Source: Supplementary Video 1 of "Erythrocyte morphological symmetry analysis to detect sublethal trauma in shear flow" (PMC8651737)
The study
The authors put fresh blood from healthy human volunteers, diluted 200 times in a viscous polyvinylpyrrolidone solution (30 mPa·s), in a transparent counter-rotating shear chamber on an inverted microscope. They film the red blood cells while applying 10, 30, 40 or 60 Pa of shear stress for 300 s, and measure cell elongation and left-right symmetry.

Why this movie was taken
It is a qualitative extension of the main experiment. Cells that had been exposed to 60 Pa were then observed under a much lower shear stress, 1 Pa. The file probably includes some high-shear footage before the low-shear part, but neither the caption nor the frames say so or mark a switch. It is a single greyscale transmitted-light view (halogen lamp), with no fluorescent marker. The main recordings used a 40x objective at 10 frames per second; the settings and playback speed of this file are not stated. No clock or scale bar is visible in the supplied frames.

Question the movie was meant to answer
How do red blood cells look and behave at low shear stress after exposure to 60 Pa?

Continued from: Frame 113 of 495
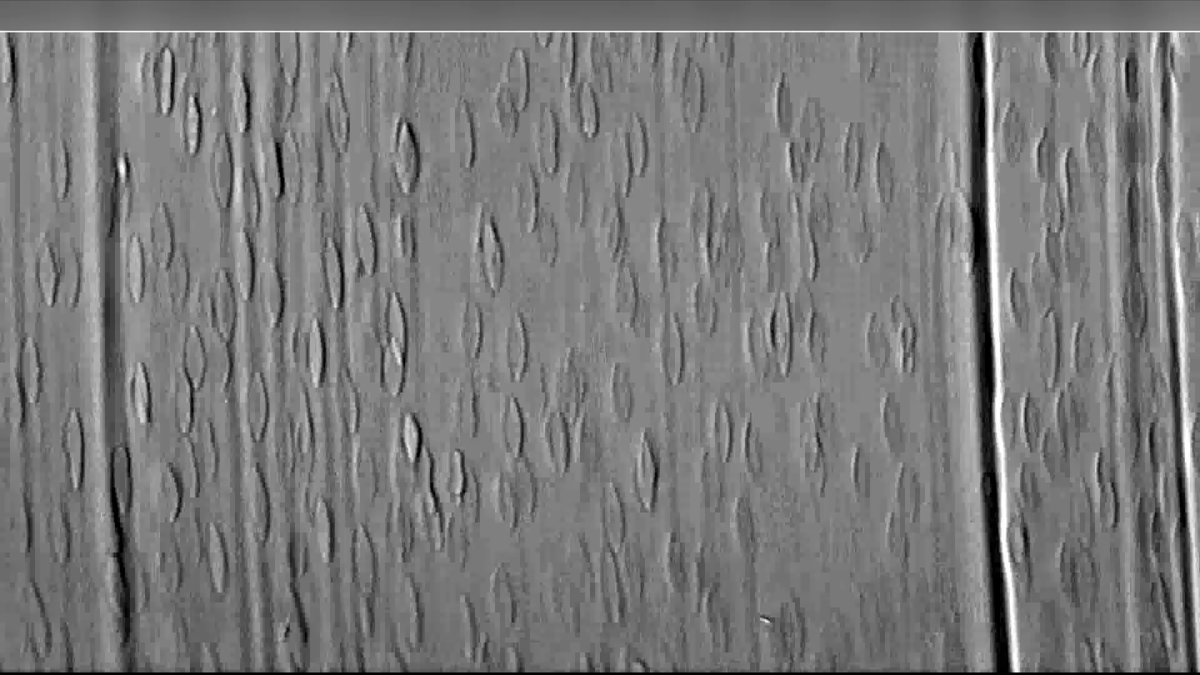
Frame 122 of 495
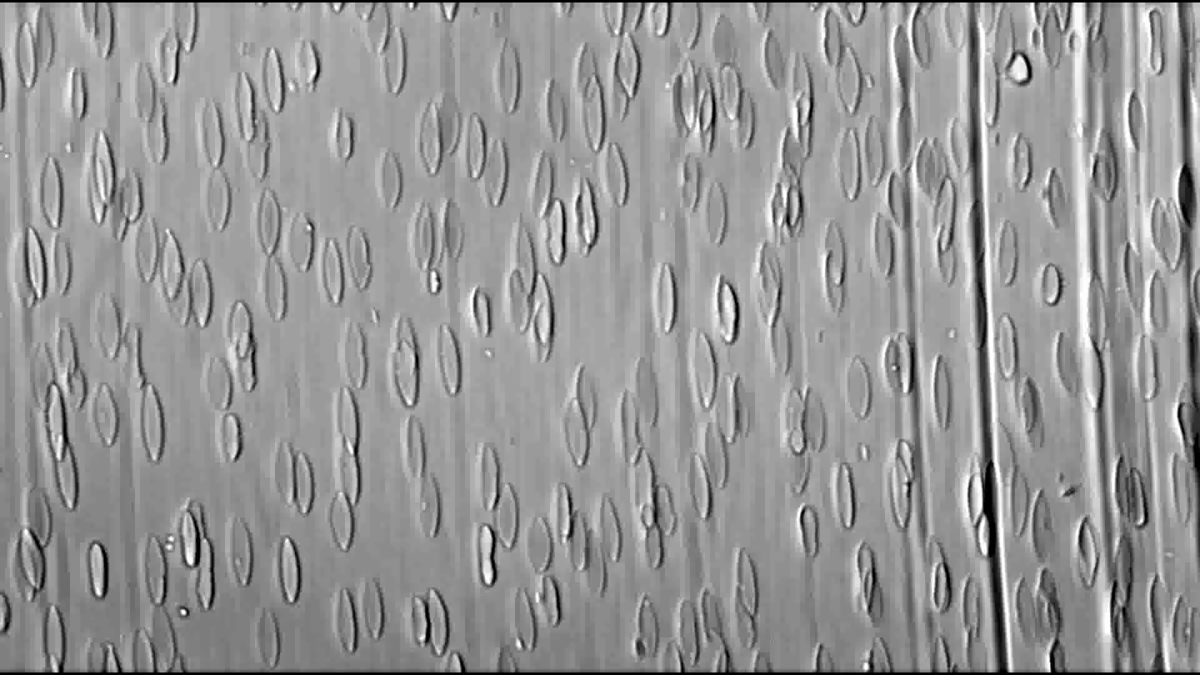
The red cells are still stretched and aligned through the whole of this interval, so the stress has not yet visibly dropped. Until just before the end, successive sets are pale spindles, many with one strong and one faint edge. Then, in a single step, the newest set shows complete outlines on both sides, but the cells are still about three times longer than wide, pointed and on the shared axis. Their elongation stays within the range seen throughout the 60 Pa footage, so viscous traction still outweighs the skeletal elasticity that would draw each cell back toward a disc. The clearer outlines therefore reflect focus or contrast rather than recoil.

The complete outlines make many cells look more symmetric, so shading probably exaggerated some earlier lopsidedness. Pinched or knobbly shapes persist, some clearly from overlap. A few short, rounded cells remain, and tiny round bodies between the cells could be platelets, vesicles or fragments; no cell is seen shedding them.

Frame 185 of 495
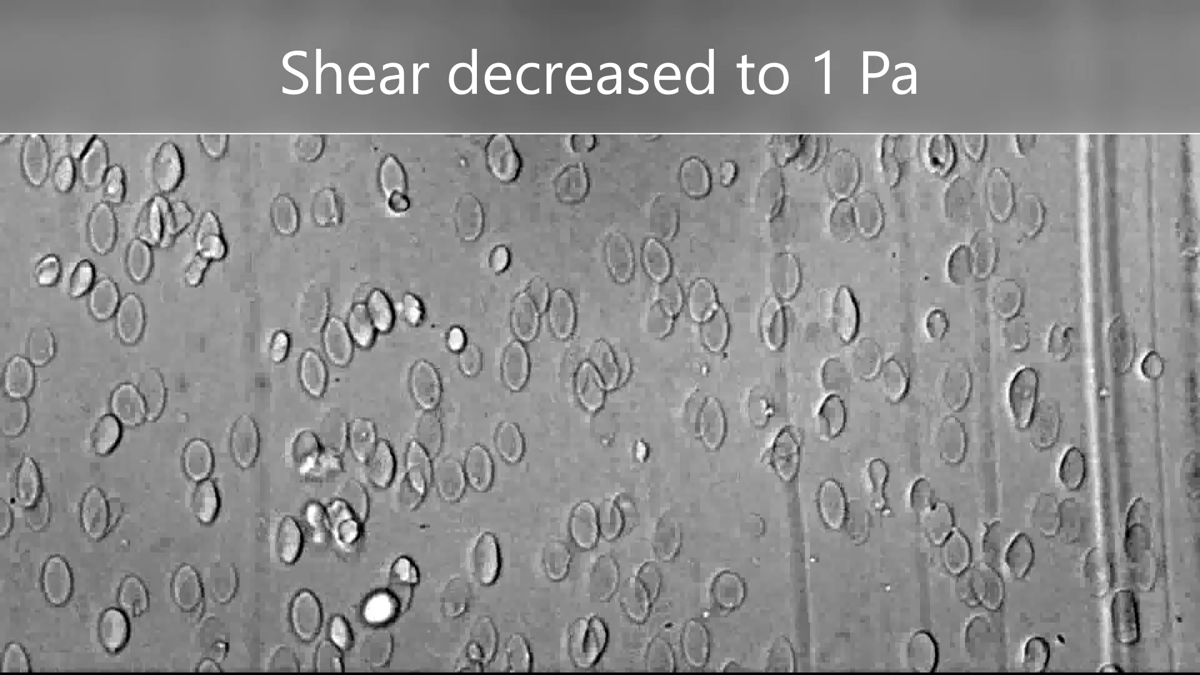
The red cells have recoiled from spindles to short ovals as the stress fell to the labelled 1 Pa: with less viscous traction, skeletal elasticity draws each membrane back toward its resting shape. The change falls between two successive images, about 0.1 s if the recording is continuous. The first relaxed cells are mostly smooth, aligned ovals with only a few folded ones.

Folding comes next. Over roughly the following half second, many cells become cupped, bent or crumpled, and alignment loosens. These forms then become much less common over about a second, leaving mostly smooth ovals along the flow. Because folding peaks after the recoil, recoil alone explains it poorly; cells may buckle while reorienting in weak, perhaps unsteady, flow as the rotation slows. In other work, strongly folded red cells also recovered within a few seconds (PMC8303182). Individuals cannot be traced here, so unfolding is inferred from the population.

Recovery is not uniform: pinched, pointed and small round cells remain, so lasting shear damage is possible but unproven. A bright oval body and nearby granular cluster can now be followed, consistent with slower flow. A round, granular cell that passed through is probably a leukocyte.

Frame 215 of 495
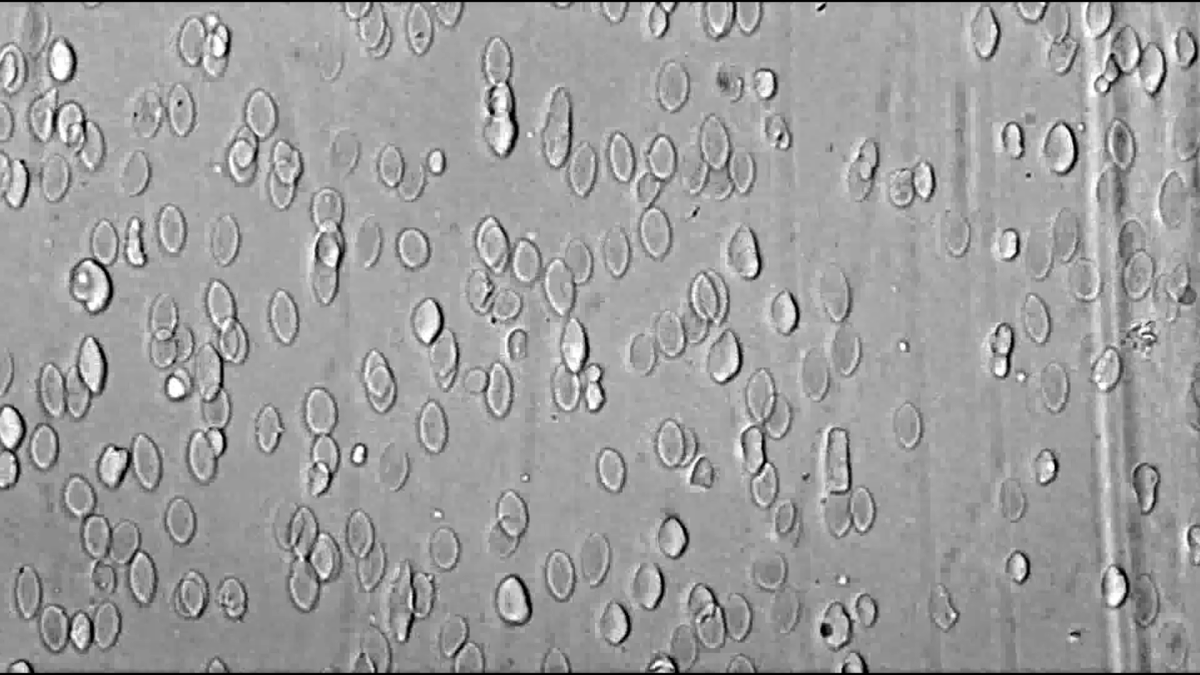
The red cells have settled into a mildly stretched steady state at 1 Pa: most remain smooth, sometimes lemon-shaped ovals on a shared axis, with no return of widespread folding. In other work, healthy red cells in a similarly viscous medium tank-tread above about 0.2 Pa (PMC8767062), so persistent ovals at 1 Pa are the expected response of soft cells, not failed recovery.

A group of brighter, stronger-contrast cells drifts together, probably at a similar depth, and can be followed. Two misshapen members behave differently from the ovals. A straight-sided, nearly rectangular cell becomes a short oval, rectangular again, then teardrop-shaped, a short oval and rectangular once more, returning about every three images. A small, pinched body goes from long and two-lobed to compact and back. Both keep the flow axis and a nearly constant width while their length changes by about a third. If the camera looks along the velocity gradient, through the chamber's plates, an end-over-end turn would appear in just this way. Three images are about 0.3 s, close to the time a stiff, elongated body should need for half a turn at this shear. Tumbling is therefore likely, with large swinging as the alternative.

Without low-shear footage before 60 Pa, damage cannot be assigned to the shear.

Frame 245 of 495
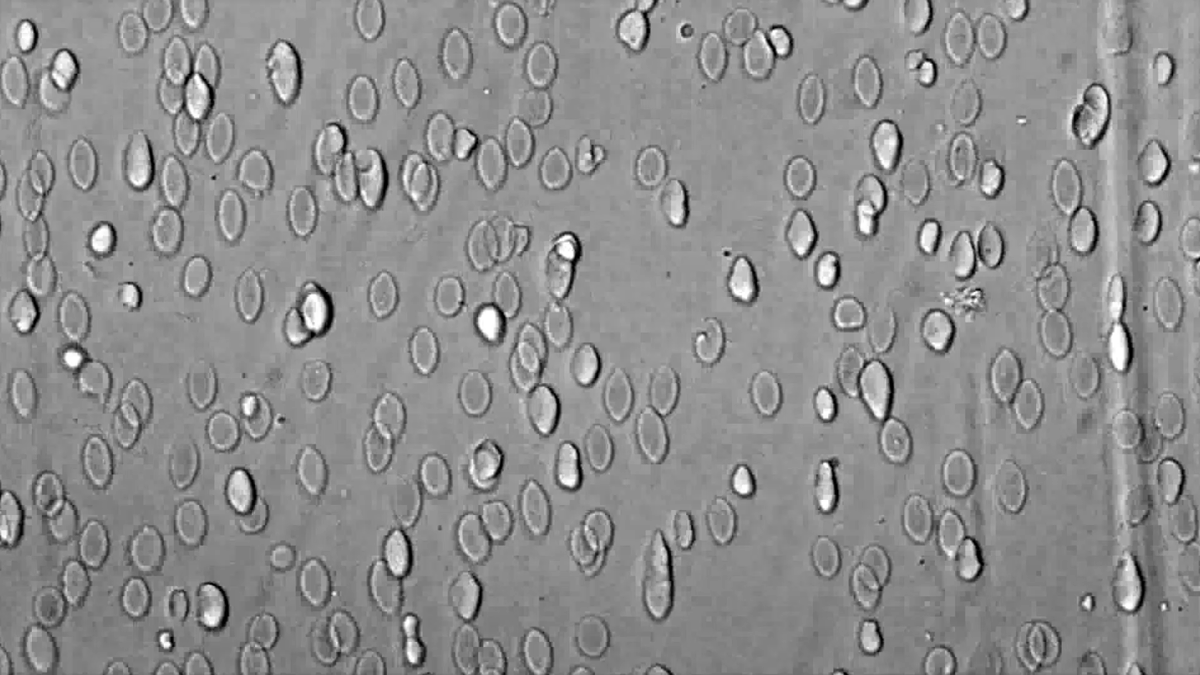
The red cells hold the mildly stretched 1 Pa state, still mostly smooth, aligned ovals, but several drifting cells change shape rhythmically. The pinched body goes from long and lobed to compact and back about every three images, shortening by roughly a third each time without leaving the flow axis. So regular a cycle, with its axis fixed, fits a folded cell or joined pair turning end over end, seen along the velocity gradient. A membrane that cannot circulate freely would make the whole body turn. One large, bright cell goes from egg-shaped to rounder, then longer and pointed; it may be doing the same, or it may be a soft cell swinging during tank-treading, as skeletal elasticity periodically opposes the viscous traction. Ordinary pale ovals beside them stay ovals throughout, as tank-treading cells should, although no membrane rotation is visible.

Small neighbours differ: one stays short throughout, so it probably has little spare membrane or is stiff.

The granular cluster also changes outline as it drifts, as a tumbling aggregate, perhaps of platelets, would. Red cells overlap it, then separate, so they show no lasting adhesion. A newly seen hook-shaped cell may be folded.

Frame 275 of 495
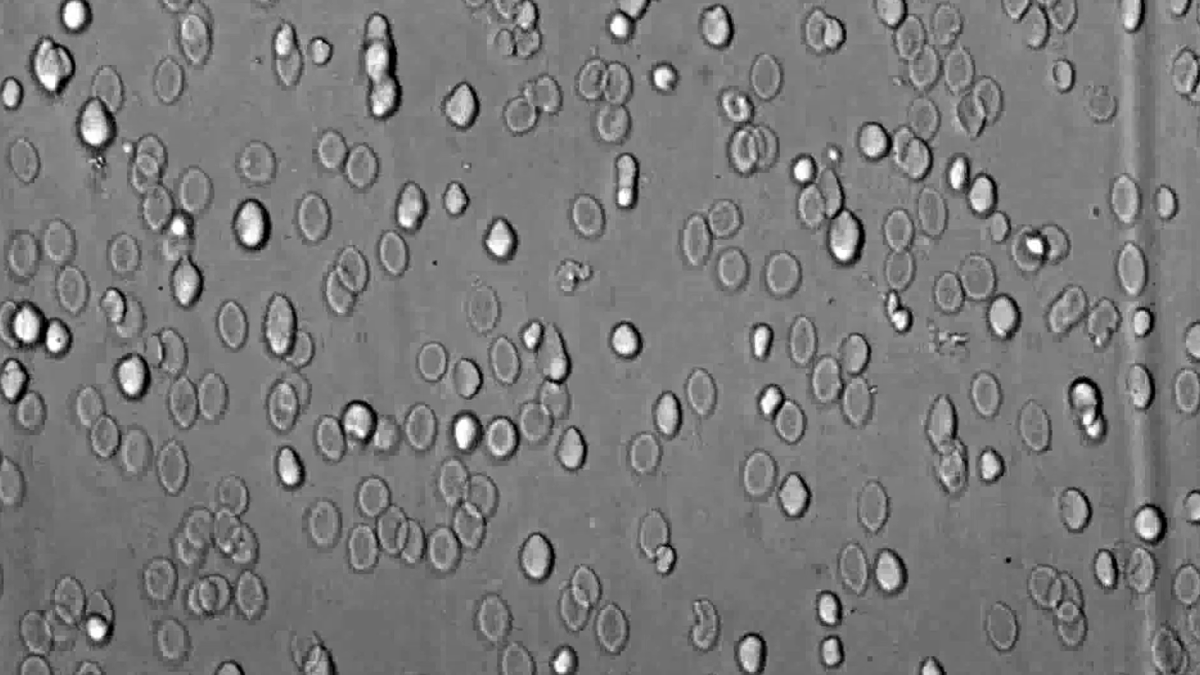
The red cells hold the mildly stretched 1 Pa state, and their differing drift speeds now show the shear itself. Two bright cells and a pale one move past the granular cluster while it barely advances, as expected if they lie at different heights in the velocity gradient between the chamber's two moving surfaces. One bright cell overlaps the cluster, and by the end the cluster lies clear again with red cells beyond it, so there is still no sign of lasting adhesion.

Another large bright body, followed tentatively, alternates between long, blunt or waisted outlines and compact ovals without leaving the flow axis. The repeated shortening again fits a joined pair or folded cell turning end over end, foreshortened as it stands up toward the viewer. Swinging of one soft cell, or a second cell overlapping it, could contribute.

Some small cells stay short throughout. A pale, notched cell may be the earlier hook-shaped one carried along, which would suggest a persistent fold, but its identity is uncertain. Dumbbell-like outlines also remain, from folding or overlap.

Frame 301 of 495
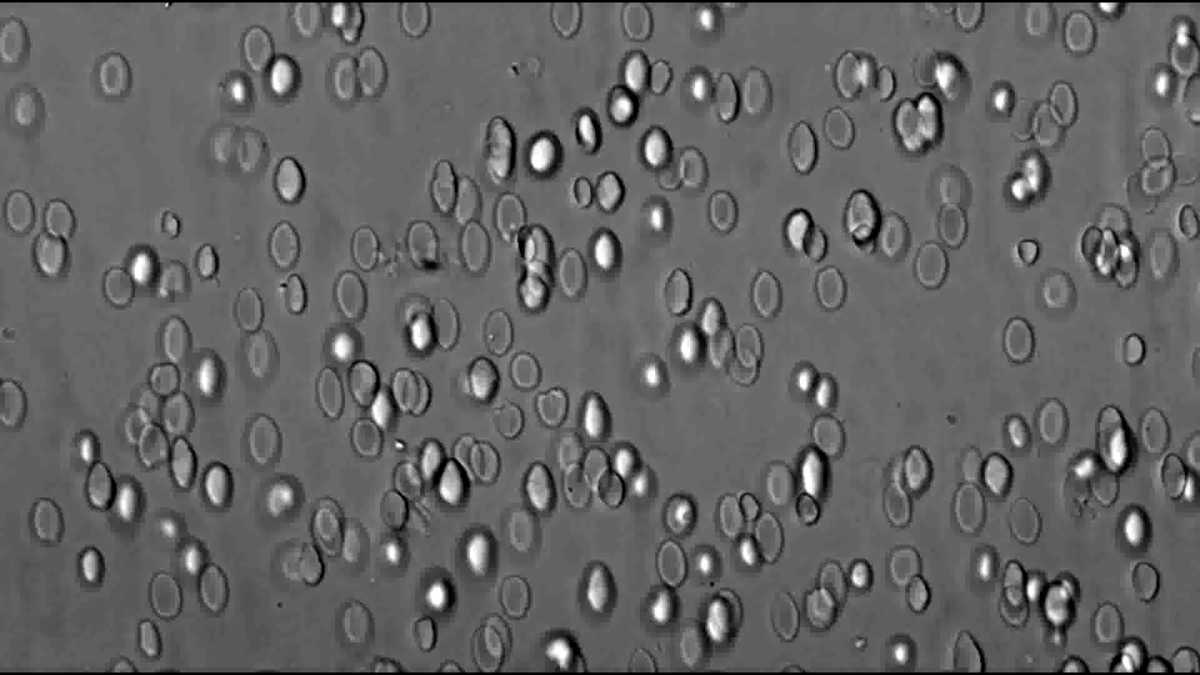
The red cells keep their mildly stretched 1 Pa state until an abrupt switch at the end. One large, bright body goes from rounded to long and waisted, then shortens to nearly round and becomes long again, keeping the flow axis. Its long form is almost twice its short form, far more than ordinary ovals change, so it is probably two joined cells tumbling end over end, seen along the velocity gradient.

Another bright cell carries a small round satellite on its flank. The two drift together through eight successive images, with the satellite always on the same side, so it is attached rather than passing at another height. This is the best bleb candidate so far: in other work, a bleb is bilayer that has pulled away from the spectrin skeleton. An adhering vesicle or platelet would look similar, and its formation is not seen.

Bright cells and one granular cluster drift in opposite directions, as expected on either side of the zero-velocity plane between counter-rotating surfaces. A second small cluster overlaps a bright cell and then separates, so lasting adhesion is still not seen.

The newest view has different cells, no streak and new borders, so it is probably another recording or field, not a sudden cell response. Its cells are also mostly short, aligned ovals, suggesting low stress, though no label confirms it. Blurred, bright cells there probably lie out of focus. Some notched or clustered outlines remain.

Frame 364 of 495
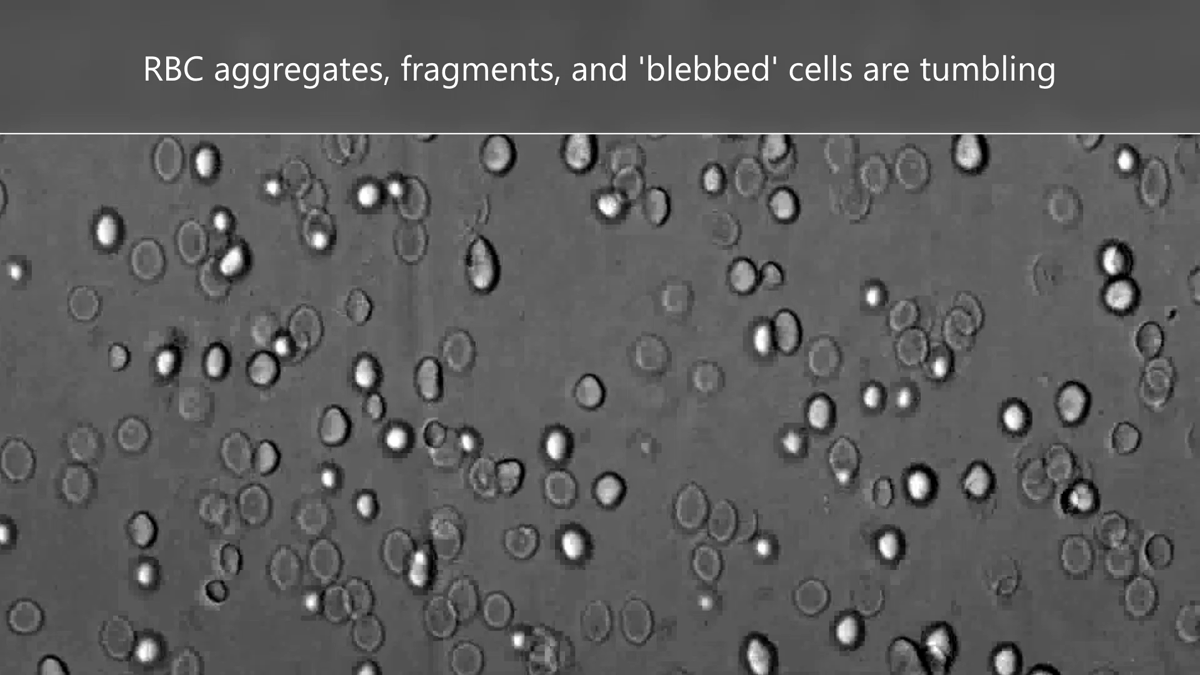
Most red cells keep aligned, short oval forms, but a minority probably turns end over end as nearly rigid bodies. The caption names these tumblers as aggregates, fragments and "blebbed" cells. One large, lobed body, followed tentatively, leans one way, becomes a compact knobbly clump, leans the other way and becomes compact again, as a turning aggregate would. Its leaning shows that it also rotates out of the plane of shear, because a pure end-over-end turn would only shorten and lengthen along the flow. Single soft cells can absorb the torque by circulating their membrane; a stiff fragment or several joined cells probably cannot.

Candidates for the other classes are small, dark-rimmed bodies and a cell with a bright knob at one end. In other work, a bleb forms where bilayer detaches from the spectrin skeleton, and pinching it off leaves a fragment. Neither event is seen here, so shear damage remains an inference.

Average elongation also waxes and wanes across the population, with cells on both sides of the view changing together. Unsynchronised swinging or tumbling should average out, so the shear itself may fluctuate, though focus varies too.

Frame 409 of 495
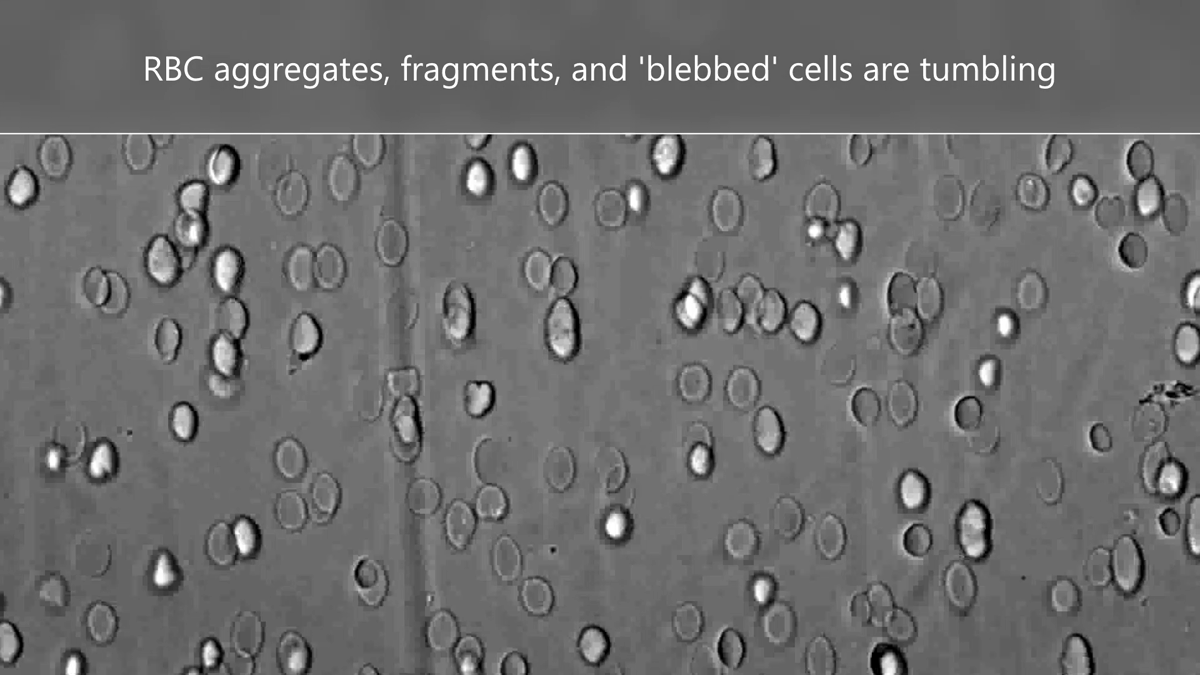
The red cells remain mostly smooth, aligned ovals, while a few unusual bodies turn or change outline among them. One small notched cell, tentatively followed as it drifts slowly, appears cleft, then compact, and finally heart-shaped. A pale body goes from rounded to notched to nearly rectangular while its neighbours stay oval. Both fit folded or joined bodies that rotate as a unit because their membranes cannot circulate freely, but overlap could mimic this and no full turn can be traced.

One teardrop cell seems to end in a dark, knobbed tip, but the dark particles there have been travelling steadily past other cells and only now cross its end. They lie at another height, so the tip is not a tether or bleb. Tiny ring-like bodies may be fragments, though no cell is seen shedding them. The ragged dark flake is probably debris.

The whole population again becomes rounder, then longer. That repeat strengthens the idea of fluctuating shear, with ordinary cells still yielding and recoiling elastically.

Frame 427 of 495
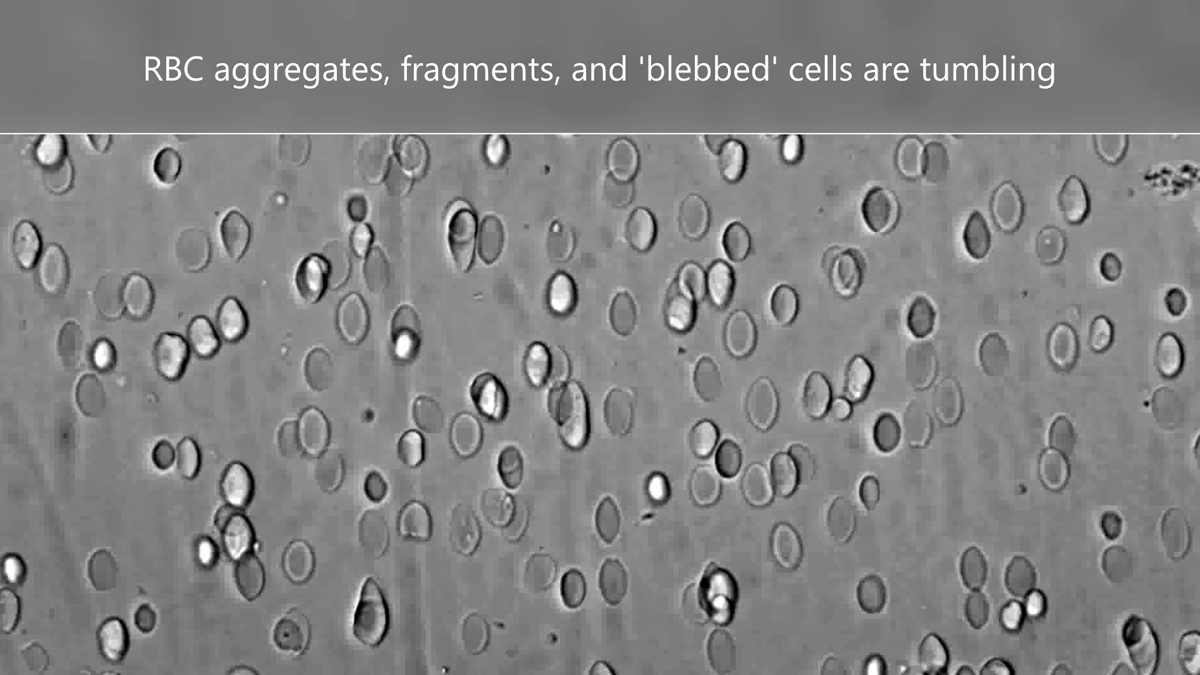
Most red cells remain soft, aligned ovals that stretch with the flow, while a few misshapen bodies turn or change outline among them. The slowly drifting notched cell, again tentatively followed, goes from heart-shaped to compact, then pointed, and finally to an oblique outline, possibly with another cell overlapping it. The nearly rectangular body drifts past a neighbour and looks notched, then perhaps flat-ended. Both fit folded or joined cells that turn as units, although no complete tumble is traced.

One bright, smooth oval carries a tiny round body on its flank, and the two drift together for several images. That makes attachment likely, so this cell is another bleb candidate, although an adhering vesicle or platelet could look the same.

Another large cell changes from a long oval to a teardrop, suggesting uneven stretching, although an overlapping cell could contribute. Many cells finally look longer and more pointed, consistent with fluctuating shear, but a simultaneous focus change weakens this. Several small, dark, rounded bodies barely elongate; they may be fragments or spherical cells with little spare membrane.

